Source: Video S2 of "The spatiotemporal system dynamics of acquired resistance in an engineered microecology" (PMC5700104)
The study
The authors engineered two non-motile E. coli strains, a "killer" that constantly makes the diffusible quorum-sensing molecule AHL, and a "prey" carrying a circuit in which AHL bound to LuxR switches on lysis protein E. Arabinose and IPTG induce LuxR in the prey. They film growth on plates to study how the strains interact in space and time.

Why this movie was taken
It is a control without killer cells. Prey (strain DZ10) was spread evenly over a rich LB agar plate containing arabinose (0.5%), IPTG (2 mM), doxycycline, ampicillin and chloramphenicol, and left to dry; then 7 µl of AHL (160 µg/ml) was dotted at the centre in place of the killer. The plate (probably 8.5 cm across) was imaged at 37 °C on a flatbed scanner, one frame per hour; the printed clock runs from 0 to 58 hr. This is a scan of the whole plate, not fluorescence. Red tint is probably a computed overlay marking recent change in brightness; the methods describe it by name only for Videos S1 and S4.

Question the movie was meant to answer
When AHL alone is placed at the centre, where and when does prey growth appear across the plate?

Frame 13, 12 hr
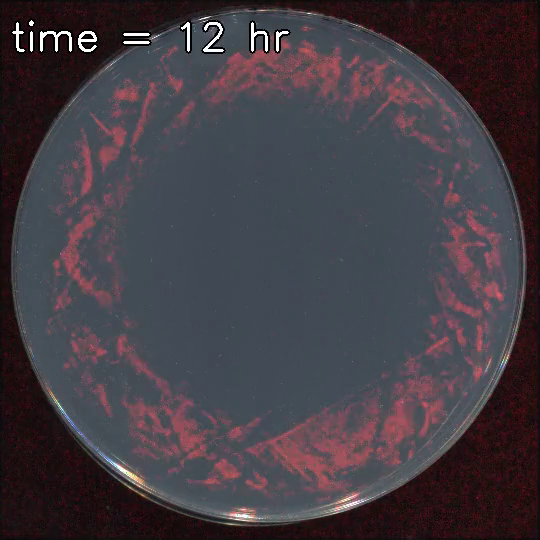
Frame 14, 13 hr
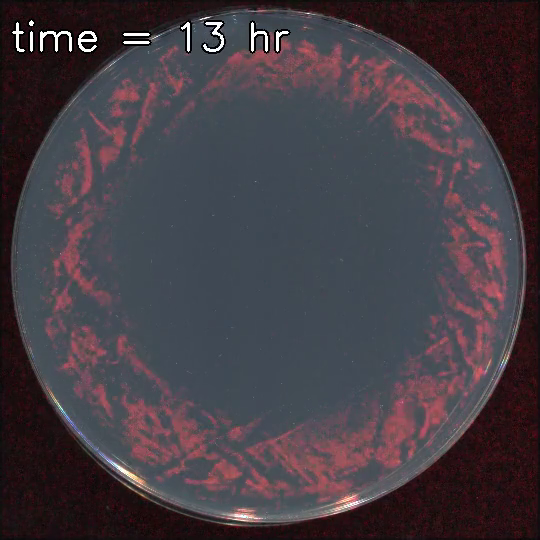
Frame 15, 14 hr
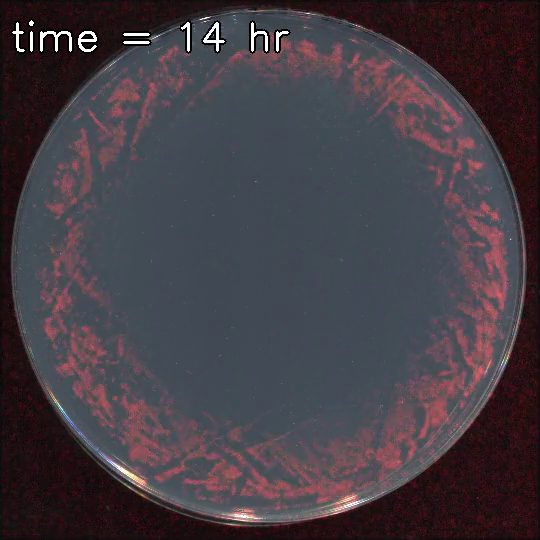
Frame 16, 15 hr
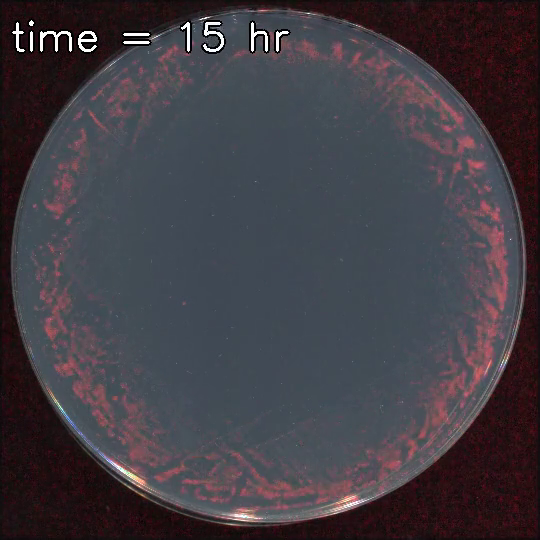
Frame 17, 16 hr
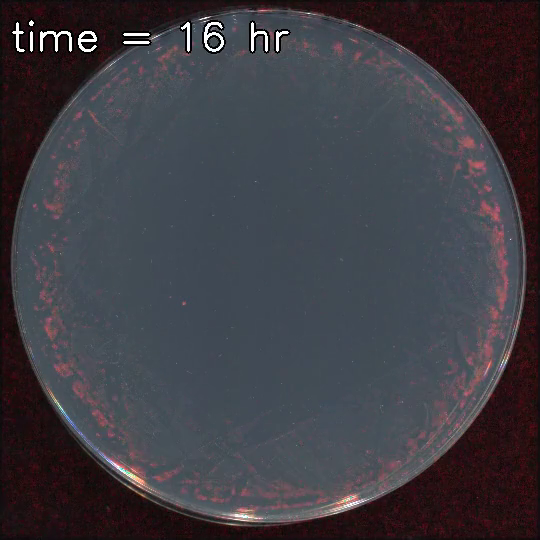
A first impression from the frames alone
Prey lawn stalls while still a thin haze, then gives discrete colonies, so late 'prey growth' is probably a variant population. Frames: the lawn appears at 9-12 hr, and its change signal fades from the inner side outward and is gone by about 19 hr. The haze never thickens afterward. Colonies then enlarge for about 40 hr on the same agar, so nutrients were not exhausted when the lawn stopped. According to the notes, the AHL-free plate (Video S3) stalls at the same hour and also gives colonies, so the brake does not need AHL. Inference: leaky protein E, possibly amplified by LuxR overexpression or a rise in plasmid copy number at density, arrests the original prey, and circuit-broken or plasmid-altered cells replace them. If so, prey patterns read late in the killer-prey experiments would describe non-responding variants rather than the engineered prey.

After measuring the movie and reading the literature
Prey stalls without killer; variants probably replace it
In all three movies of the original engineered prey on inducer plates, including one with no killer and no killing signal, growth stops as a faint film within about 16 hours and separate colonies follow, which are probably escaped variants, although no colony from the killer-free plates was ever tested.

What is missing comes first: no colony from this plate or the killer-free plate was genotyped, no clean E deletion was filmed, and only one E-broken isolate appears on inducers.

The observation holds in 3 of 3 movies of naive prey on inducers. A film appears at about 9-10 hours and stops brightening by about 11-16 hours. Near the rim here, pixels away from colonies gain 2.1 grey levels by 16 hours and 2.0 by 32, while colony pixels go from 7 to 41 by 56 hours. The red tint lags because it spans five hours. The film does creep later, most in the killer-free movie (3.4 to 6.6), so 'never thickens' is slightly too strong.

AHL is not needed: prey alone stalls across the plate. Starvation is unlikely: without inducers the lawn is about four times brighter at 20 hours.

Two later videos approximate the tests the first reader asked for. PreyR2, with IS10 in the protein E gene, grows on inducers to a smooth thick lawn with no colony phase. PreyS2, with no E mutation found and scored AHL-sensitive, also passes the stall yet is cleared near the killer. So 2 of 2 isolates keep a no-stall phenotype when respread, and losing the brake is not the same as losing the AHL response. 'Variants' is probable; 'non-responding' is too broad. Against a single E-broken class, only 2 of 7 sequenced colonies had E insertions, and only 189 of 434 picked colonies scored resistant, while 154 hardly grew. Some late colonies may therefore not be heritable escapers.

Origin is less certain. The inner ring holds 0 colonies with AHL and 2 with killer, against 101 with neither, which disfavours fully resistant cells in the inoculum. AHL-sensitive escapers in the inoculum are not excluded, and 18 colonies lie where film was barely measurable or absent. Arising on the plate is inference.

The paper plots the stall in Fig. S1B, which holds near 3 until about 28 hours, but the text read says only that no kill zone formed. It credits resistance to killer exposure; its unexposed control was fresh overnight prey, which cannot separate killer from inducer pressure.

The principle is known: lysis circuits are overtaken by mutants, and leaky E selects inactivating mutations in cloning (source Methods). What is left as new is a re-reading of this paper's own control. Brightness is not cell number, each condition is one movie, and the molecular cause of the brake is untested.

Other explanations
1. Nutrient exhaustion. Against: S5 and S8 lawns get several times brighter; colonies keep growing on stalled plates. 3%.
2. Cost or acid from arabinose, IPTG, LuxR or mCherry, not E. Against: PreyR2 and PreyS2 grow thick with the same additives. For: PreyS2 has no E mutation, so its escape could be lower LuxR or general burden; n = 1 for E. 15%.
3. Antibiotic decline or plasmid loss (satellites). For: gives late colonies; could explain some of the 154 of 434 that hardly regrew. Against: S5 and S8 have the same antibiotics and no such phase. As main source 8%.
4. Non-heritable persisters or slow starters. For: staggered appearance; 154 of 434 hardly regrew; 76 of 434 sensitive. Against: 2 of 2 isolates kept a no-stall phenotype when respread. As main source 15%.
5. AHL reaching the rim. Shapes the inner edge in S2, but cannot explain S3. 2% for the stall.
6. Display artefact. Against: overlay-free S1 panel shows it; growth is seen in S5, S8, S11. Under 2%.
7. Variants already in the inoculum. Fully resistant ones: disfavoured by the empty centre, though they may account for the few early, large inner colonies. AHL-sensitive brake escapers: not excluded. Together 35-40% as main origin.

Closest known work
Nearest opened: PMC11411163 (passages). AHL-induced lysis toxin PFO in E. coli; sequenced mutants that no longer lyse take over. Same: escape from a lysis circuit. Differs: liquid culture and microfluidics, selection by AHL induction. 
PMC5700104 (source, opened): same plates, IS10 in E, resistant colonies. Differs: escape tied to killer/AHL.
PMC5405515 (opened, passages): untagged phiX174 E could not be cloned without inactivating mutations, put down to leaky expression. The source's Methods say the start codon was mutated in every one of over ten clones. Differs: no plate dynamics.
PMC9649629 (opened, passages): leaky toxic DNase gave only mutated plasmids. Same principle, other circuit.
PMC4305986 (keyword look, no match). PMC12479964, PMC11813585 (abstract listing only).
Left as new: reading the AHL-free stall and colony replacement from the source paper's own control, and the contrast of R2 and PreyS2 on inducers.

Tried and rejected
Film decline after the stall as evidence of lysis: S3 inner ring 4.5 to 3.4, S2 2.1 to 1.9, within possible drift; not claimed. First appearance script returned no output; replaced by a Gaussian-difference filter. Times before 14 h contaminated by texture; the spot counter of a check also counts lawn grain in S5 (302-458 spots), so it was not used to compare S5. Total colony count S3 against S1 as proof of stronger selection: rejected, the excess is mainly in the centre that AHL clears. Constant colony-to-film ratio: rejected, it varies. 'Late prey are all non-responders': rejected by Fig. 2F and S11.

